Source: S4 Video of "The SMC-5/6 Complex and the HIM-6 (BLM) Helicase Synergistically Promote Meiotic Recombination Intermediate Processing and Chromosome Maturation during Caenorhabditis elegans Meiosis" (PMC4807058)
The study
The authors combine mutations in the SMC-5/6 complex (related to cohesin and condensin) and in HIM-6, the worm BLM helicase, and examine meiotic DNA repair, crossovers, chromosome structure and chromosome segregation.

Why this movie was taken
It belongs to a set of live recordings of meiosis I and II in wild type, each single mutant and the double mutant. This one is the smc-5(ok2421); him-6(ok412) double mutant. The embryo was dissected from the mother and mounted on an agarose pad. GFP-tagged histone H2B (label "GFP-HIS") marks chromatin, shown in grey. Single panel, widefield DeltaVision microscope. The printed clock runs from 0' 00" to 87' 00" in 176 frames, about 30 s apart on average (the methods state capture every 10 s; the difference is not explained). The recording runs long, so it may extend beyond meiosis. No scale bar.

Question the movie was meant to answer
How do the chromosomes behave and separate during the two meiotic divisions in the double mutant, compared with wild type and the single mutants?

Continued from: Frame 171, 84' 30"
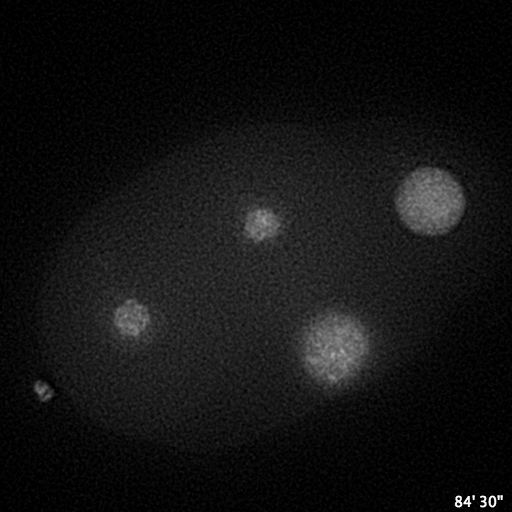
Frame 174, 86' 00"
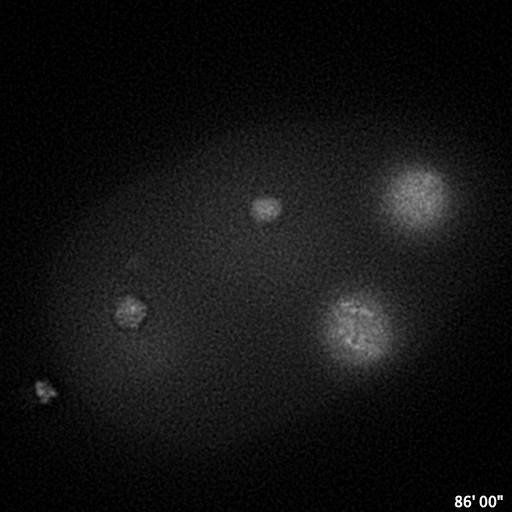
ABa and ABp are progressing through anaphase, which strengthens the case that the discs at 84' 30" were daughter sets seen end-on. Beside each sharp set a blurred GFP-H2B halo appears by 85' 00", then spreads and shifts off to the same side, toward the ventral (EMS) side, by 86' 00". This is probably the sister set moving out of focus on a tilted spindle. The sharp sets shrink further, consistent with compaction near the poles. Neither shows a trailing strand, but links along the line of sight would be hidden. On ABa's side away from its blurred sister, a very faint smudge persists from 84' 30" through 86' 00"; it could be a defocused chromatin fragment, but it is too dim to identify.

EMS is clearly in prophase: its clumps resolve into short threads within a persistent diffuse pool, so its envelope is probably largely intact. Its nucleus moves nearly half its diameter, probably through centrosome-driven positioning, and closes on P2 by about a sixth. P2 shows no condensation; its final softening is a focus effect.

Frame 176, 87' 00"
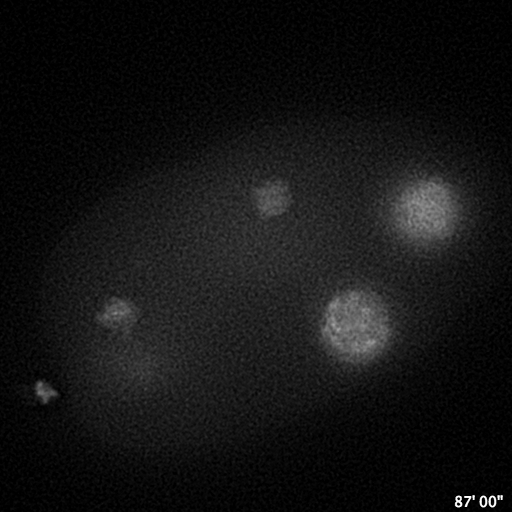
ABa and ABp are probably leaving anaphase and beginning telophase. Each visible chromatin set broadens by about a quarter while its GFP-H2B dims, consistent with early decondensation, although defocus adds to both. The sets also move away from their blurred sisters, as expected if spindles are still separating them. ABa's set grows ragged, with short projections, one faintly toward its sister. This could be trailing arms or a stretched link, but one soft frame cannot distinguish these, and ABp shows nothing similar.

EMS remains in prophase: threads are clear at 86' 30", then its optical section shows mostly rim foci, with the diffuse pool retained, so its envelope is probably intact. P2 shifts about a quarter of its diameter but stays finely grained, still lagging EMS.

The recording ends with cell cycles continuing in lineage order despite the visible meiotic chromatin bridge. That shows early divisions tolerate the defect, not that these cells carry intact or complete genomes; the still polar-body chromatin adds no new evidence.

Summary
The fertilized egg completes two female meiotic divisions, discards chromosome sets into polar bodies, then begins embryonic cycles. Clean separation requires that DNA joints left by recombination first be removed, a task normally shared by SMC-5/6 and HIM-6.

Here the condensed chromosomes (0' 00") entered anaphase I by 5' 00", but several histone-bearing strands, later one, linked the separating sets until 10' 00", and a strand was seen again at 12' 30". Meiosis II nevertheless proceeded, its sets clearly apart by 19' 30". The maternal pronucleus formed by 25' 00", and both pronuclei grew, migrated and met at 38' 00". The maternal one began losing its diffuse histone at 38' 30", about two minutes before the sperm's; both were largely cleared by 42' 00".

The zygote aligned both parental sets by 44' 30" and was in anaphase by 45' 30", with a thin thread between the sets. AB entered mitosis near 62' 00", P1 about 4.5 minutes later, and four nuclei were present by 74' 30". At 87' 00" ABa and ABp were probably in telophase, EMS in prophase and P2 still uncondensed.

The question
In this double mutant, maternal chromosomes move apart in both divisions, but not cleanly. The best evidence is the anaphase I bridge from 5' 00" to 10' 00" and at 12' 30". Meiosis II shows a speck between the sets at 19' 30" and a taper toward the first polar body, but no definite bridge at 21' 30". A thread at 38' 00" pointing at the second polar body, and a protruding strand at 39' 30" to 40' 00", suggest that a link may have outlasted meiosis. In the study's wild-type, him-6 and smc-5 recordings the sets part in both divisions with a clear gap, so the bridging is seen only when both genes are lost, though that rests on one embryo each. Persistent recombination joints are the likely cause, but histone labelling cannot identify them, and overlap hides chromosome numbers and shapes.

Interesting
1. The maternal pronucleus began losing its diffuse histone about two minutes before the sperm's, with a strand protruding (39' 30" to 40' 00"). A DNA tether may have ruptured its envelope. The early start is clear; the cause is a guess. Test: image envelope and DNA markers in z-stacks, and ask whether removing SPO-11, which makes meiotic breaks, prevents the strand.

2. A thin thread joined the beaked first daughter nuclei at 50' 00". From 47' 00" to 52' 00" their spacing grew by only a quarter, against about 2.5-fold in the him-6 recording; P1 carried a nub at 55' 00". A mitotic bridge probably slowed separation and resolved late. In C. elegans embryos the midbody nuclease LEM-3 processes such bridges [PMC5820297]. Confidence is good for a thread, moderate that it held the nuclei. Test: image membrane and DNA together, sever the thread by laser, measure recoil, and remove LEM-3.

3. P1 lagged AB by about 4.5 minutes at envelope breakdown, versus roughly two in wild type [PMC7859328]. Checkpoint signalling is plausible, but one embryo and possible temperature or light stress keep confidence low. Test: compare many embryos under matched conditions, with and without ATL-1/CHK-1 depletion.

